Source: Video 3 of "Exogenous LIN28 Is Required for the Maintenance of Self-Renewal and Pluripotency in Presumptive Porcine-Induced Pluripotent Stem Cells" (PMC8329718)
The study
The authors reprogram pig fetal fibroblasts with retroviruses carrying human OCT4, SOX2, KLF4 and C-MYC, with or without LIN28, and compare the resulting cell lines, including how they differentiate in culture.

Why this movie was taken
It is part of the test of spontaneous cardiogenic differentiation. The line is VSMUi001-E, made with five factors (with LIN28). Embryoid bodies were formed from 5,000 cells each in medium without LIF and bFGF, then plated at day 3 on gelatin-coated coverslips, one per well. The companion movies show one four-factor line and another five-factor line. This is a single transmitted-light view at 40× magnification with no fluorescent marker; black borders surround the image. The culture day, frame interval and playback speed are not stated, and there is no clock or scale bar.

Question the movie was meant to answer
Does any part of the differentiating culture move, and if so where, how much, and with what pattern over time?

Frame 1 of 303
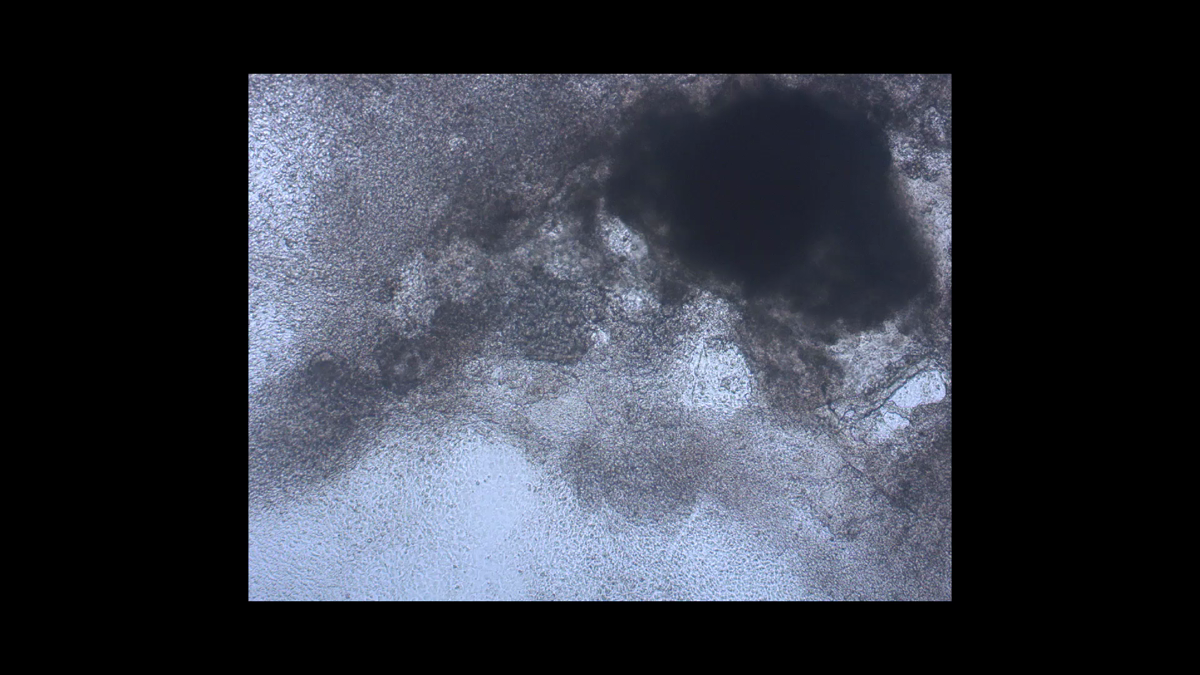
An embryoid body from a five-factor pig iPSC line has attached and spread into a culture of very uneven thickness. The nearly opaque mass is probably its original core, many cells deep and absorbing or scattering most of the light. Around it, the outgrowth forms thick, granular ridges that grade into a thin, paler cell sheet farther out, while clear, sharply bordered pockets beside the core look like thin spots or fluid-filled cavities within the tissue.

Withdrawing LIF and bFGF removes signals that support self-renewal, and aggregation lets cells signal to one another and adopt mixed germ-layer fates. In other pluripotent lines, some mesodermal cells become cardiomyocytes: pacemaker-like cells depolarise spontaneously, calcium enters and triggers further release from the sarcoplasmic reticulum, myosin pulls on actin, and gap junctions spread the excitation so that a patch twitches as one.

The movie tests whether any such patch exists here. Rhythmic, repeated shortening that returns to the same position would favour cardiomyocytes; slow, one-way displacement would suggest migration or spreading, and uniform shifts of the whole field would suggest stage drift. A single unlabelled frame reveals neither motion nor cell identity, so for now the tissue is established and structurally varied, its contractility unknown.

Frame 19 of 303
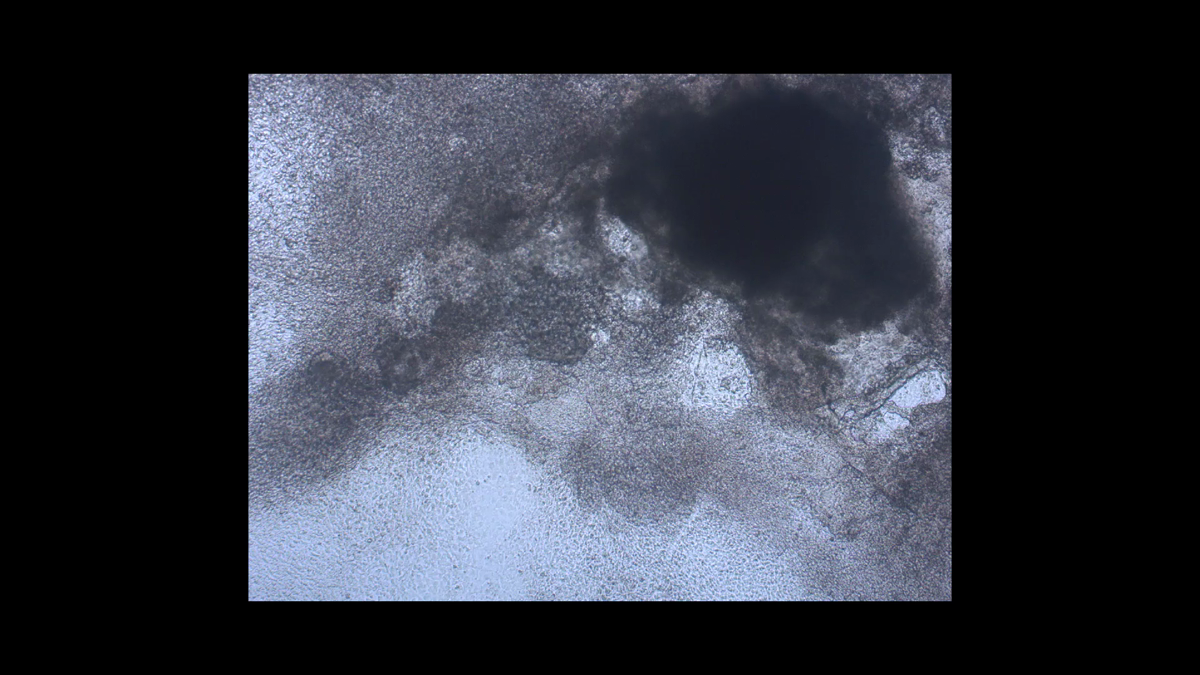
Part of the culture contracts once. The tissue is at rest through frame 12. By frame 13 the granular patch between the embryoid body core and the paler sheet has been drawn toward the bright spot at its edge, by up to about 0.5% of the image width, while the strip of tissue between that spot and the large clear pocket shifts the opposite way. Two neighbours converging is what shortening tissue does; stage drift, refocusing or one-way migration would not produce it. By frame 19 the strip has begun to recover, while the patch is still drawn in.

The core, the centre of the clear pocket and the pale outer sheet hold still, so the pull dies out in stiffer, passive surroundings. Probably a membrane depolarisation raised calcium in a coupled group of cells and myosin crossbridges engaged across it. A new image appears only every six frames, so the speed of onset is unresolved. One contraction gives no rhythm, and without a marker it cannot separate cardiomyocytes from other muscle.

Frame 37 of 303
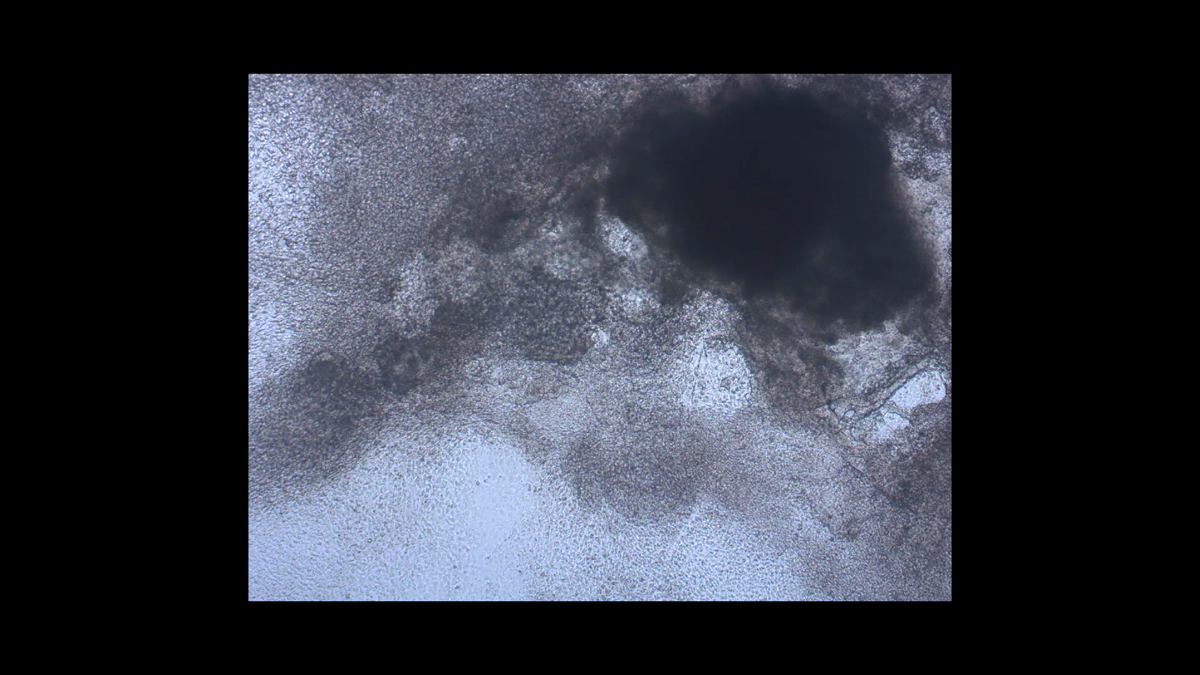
The contracted tissue relaxes and then rests. By frame 25 the granular patch and the strip beside the large clear pocket have moved almost all the way back, and by frame 37 both have lain still at their starting positions for several images. The embryoid body core and the outer sheet never moved, so nothing has migrated or spread.

A full return to the same place shows that the shortening was reversible and left no lasting deformation. Probably calcium was pumped back into the sarcoplasmic reticulum and out of the cells, crossbridges detached, and stretched neighbours and matrix pulled the tissue back to its resting length. The quiet that follows would then be the interval in which pacemaker-like cells drift slowly toward threshold. Cardiomyocytes fit this twitch and rest well, but a single cycle could equally come from smooth or skeletal muscle cells. A second contraction in the same place would show that the activity is spontaneous and recurrent.

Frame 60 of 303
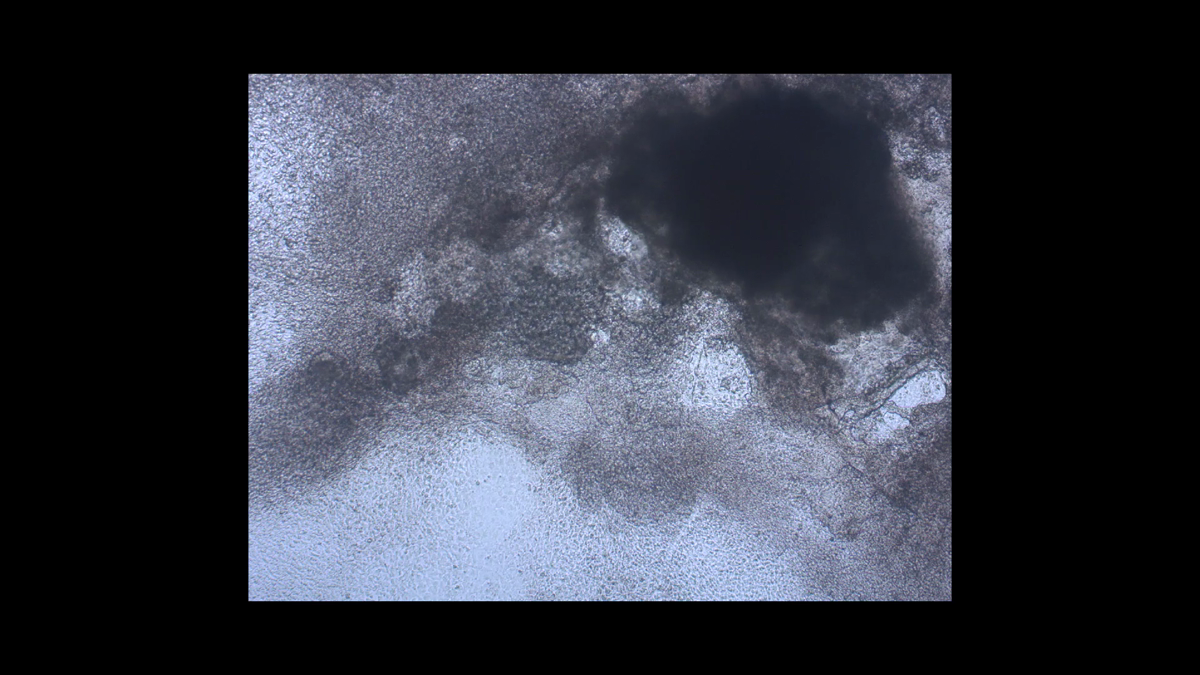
The same tissue contracts a second time. It rests through frame 48, and by frame 49 the granular patch is again drawn toward the bright spot, rounder and darker at its lower end, while the strip beside the large clear pocket shifts toward the spot from the other side. The movement is as large as before and follows the first contraction by about 36 frames. From frame 55 to 60 the strip is mostly back in place while the patch is still about half displaced, so the patch relaxes later.

Recurrence at the same place, size and direction points to cells that excite themselves. Probably pacemaker-like cells reach threshold, gap junctions recruit their neighbours, and each calcium rise engages the same crossbridges. The delayed release of the patch could mean that it is activated later than the strip, or that its cells clear calcium more slowly. Two contractions do not yet establish a rhythm, and no marker separates cardiomyocytes from other spontaneously active muscle.

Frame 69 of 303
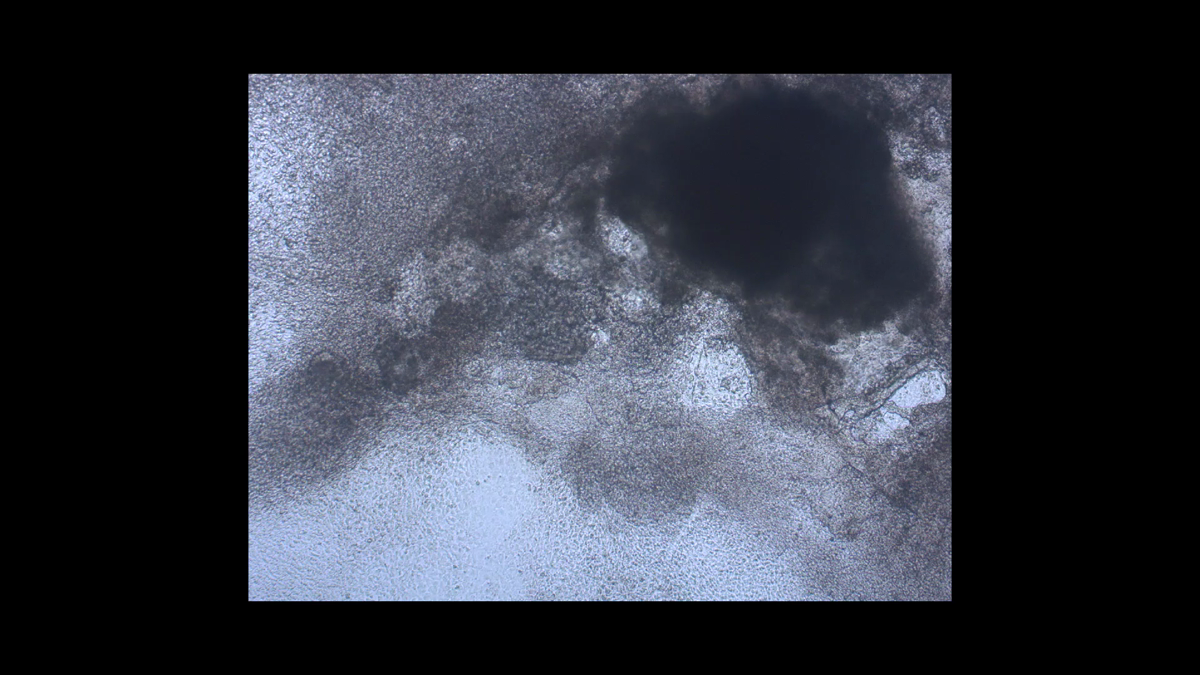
The second contraction finishes and the tissue rests. The granular patch, still partly drawn in at frame 60, is back at its resting position at frame 61, and it stays there with the neighbouring strip through frame 69. Any differences between images are now no larger in the patch than at rest elsewhere.

This return is as complete as the first, so the cells cycle between the same two positions without accumulating strain. The elastic tissue around them probably does part of the work, re-stretching the cells once falling calcium lets crossbridges detach. In cardiac muscle, the pause that follows is active cellular work as well as rest: calcium is cleared and ion currents in pacemaker-like cells carry the membrane slowly back to threshold. Stillness here therefore does not count against beating.

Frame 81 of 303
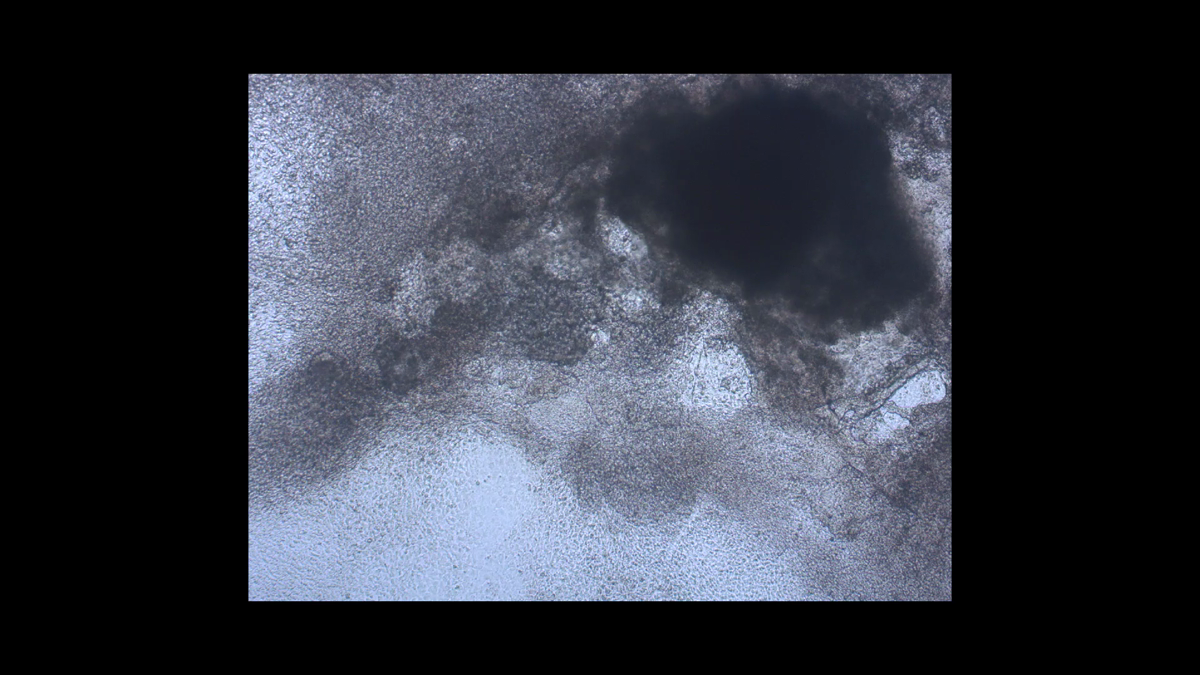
A third contraction begins, and for the first time it is caught part-way. The tissue rests through frame 78. At frame 79 the strip beside the large clear pocket has covered about three quarters of its usual excursion, while the granular patch has covered only about half of its own. The strip therefore leads and the patch follows, which matches its earlier recovery after the second contraction.

That order would fit a wave of excitation that starts on the pocket side, crosses gap junctions and reaches the patch later. It could also arise if all cells fired together but the patch, being thicker or more heavily loaded, shortened more slowly. The new onset comes about 30 frames after the second and the previous gap was about 36; with a fresh image only every six frames, both fit one steady period. Three recurrences at the same site make spontaneous muscle activity the best reading, with cardiomyocytes likeliest but unproven.

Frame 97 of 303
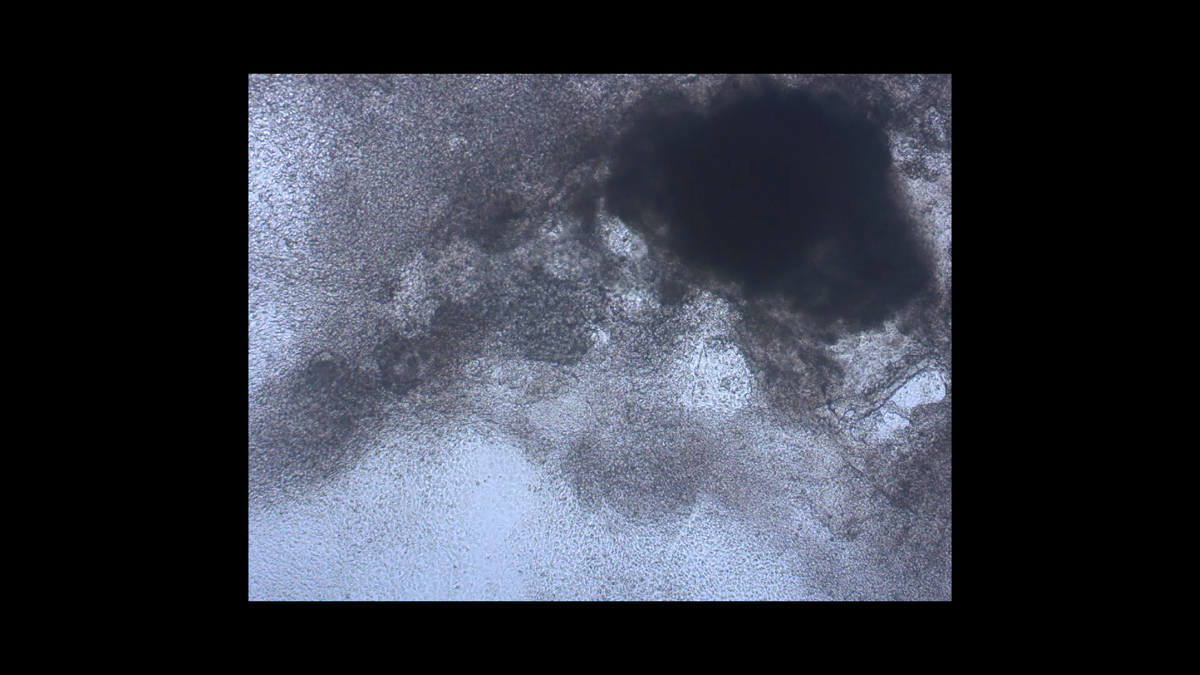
The third contraction completes and releases. The granular patch, part-way in at frame 81, is fully drawn toward the bright spot by frame 85. By frame 91 the strip beside the large clear pocket is back at rest and the patch nearly so, and by frame 97 both are still.

The full excursion matches the first two, so each activation recruits about the same tissue to about the same degree. That suits well-coupled muscle, in which an action potential spreads to every connected cell rather than to a varying fraction of them. The sequence of depolarisation, calcium rise, shortening and re-stretching by elastic neighbours is inferred; only the displacement is visible. The core, the pocket centre and the outer sheet again stay put, so the surrounding tissue absorbs the force within a short distance.

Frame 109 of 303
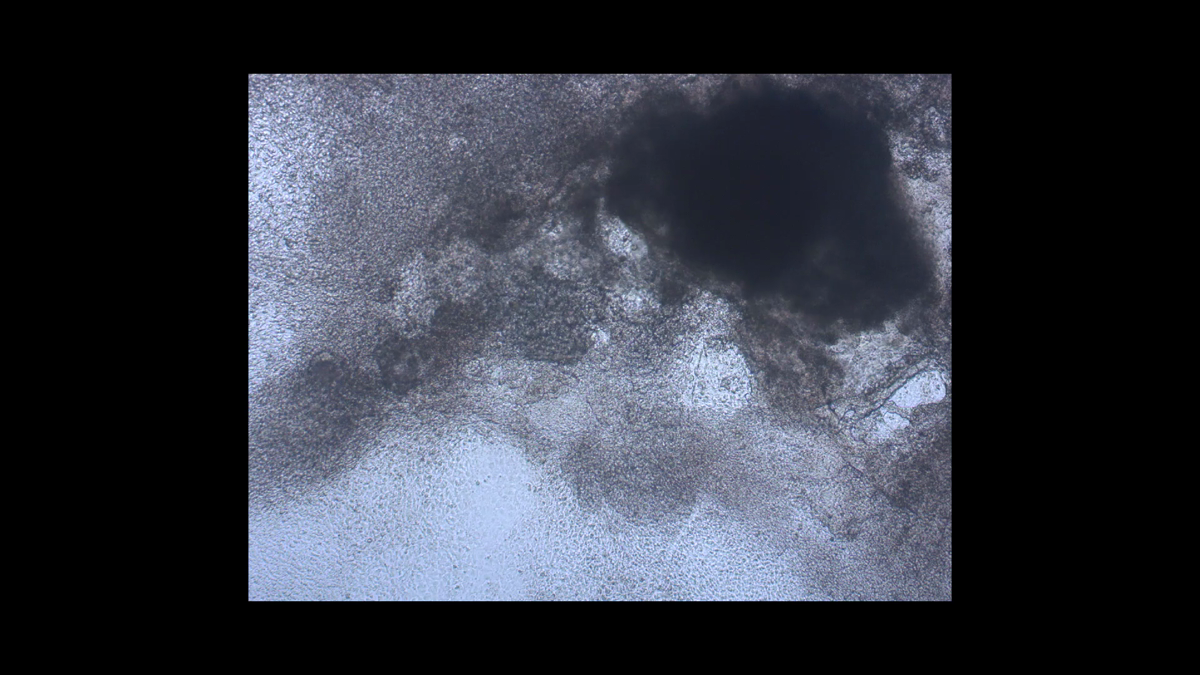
The culture is in a resting phase. From frame 97 to 109 the granular patch and the strip beside the large clear pocket hold the same positions they returned to after each of the three contractions, and differences between images there are no larger than during earlier rests. The rounded clumps in the ridge farther from the core and the pale outer sheet are equally still.

After three full contractions, this quiet reads as the interval between beats. In beating cells it is when calcium stores refill and pacemaker currents bring the membrane slowly back toward threshold. The steadiness of the resting position also shows that the cells carry no visible residual shortening, so relaxation between beats seems complete. Because the frame interval is unknown, the length of the pause cannot be given in seconds.

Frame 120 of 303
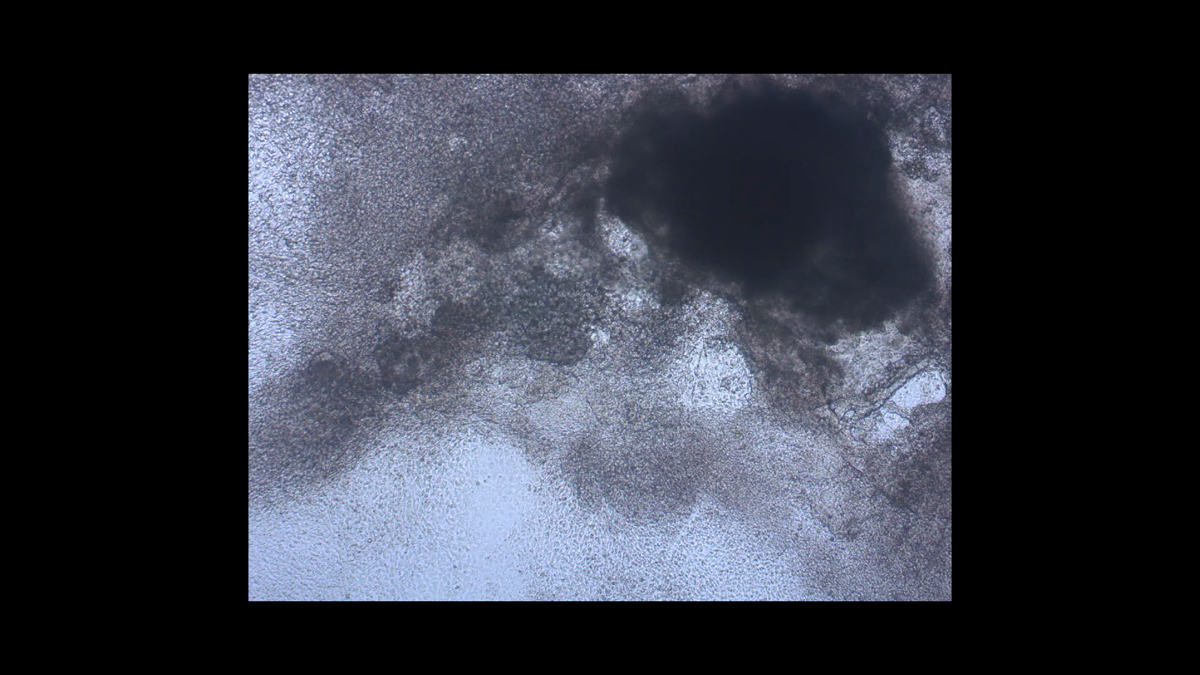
The tissue contracts a fourth time. It rests through frame 114, and by frame 115 the granular patch is drawn toward the bright spot, its lower lobe rounder, darker and crisper, while the strip beside the large clear pocket converges on the spot from the other side. This position is held to frame 120. The rounded clumps nearest the patch are tugged slightly toward it, but the outer sheet and the core do not move.

Onsets near frames 13, 49, 79 and 115 are 36, 30 and 36 frames apart. Given one fresh image per six frames, that is what a fairly steady pacemaker would produce, and the apparently sudden onset and flat hold owe much to the coarse sampling. Probably one group of pacemaker-like cells drives the whole active area through gap junctions. Cardiomyocytes are the leading candidate, although spontaneously active smooth or skeletal muscle could also contract repeatedly.

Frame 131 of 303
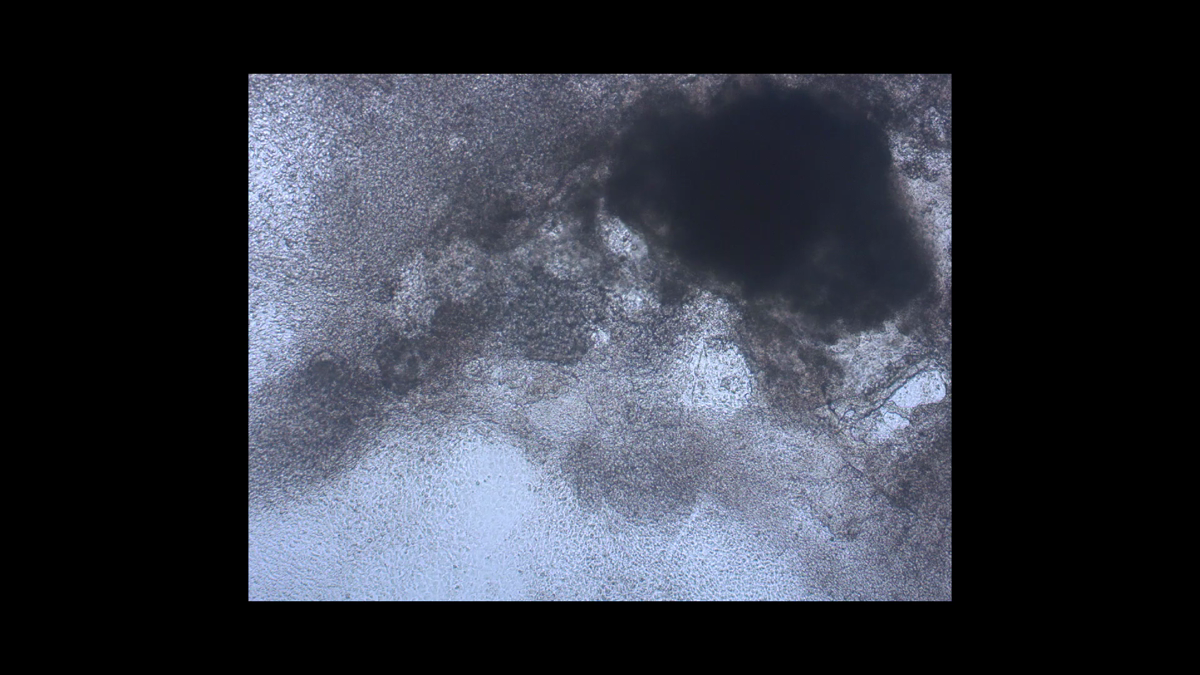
The fourth contraction releases, with the two active regions recovering in sequence. At frame 121 the strip beside the large clear pocket is mostly back in place, while the granular patch is still about half displaced toward the bright spot. By frame 127 both are at rest, and they stay there to frame 131. The core and outer sheet never moved.

The strip also led the patch at the start of the third contraction, so early activation on the pocket side, followed by the patch, would explain both observations. Slower calcium removal or heavier mechanical load in the patch remains possible. In either case the cells probably relax as calcium is cleared and crossbridges detach, and elastic neighbours re-stretch them to the same resting shape. Reversal to an unchanged position again favours muscle contraction over migration, with cardiomyocytes the leading but unproven identity.

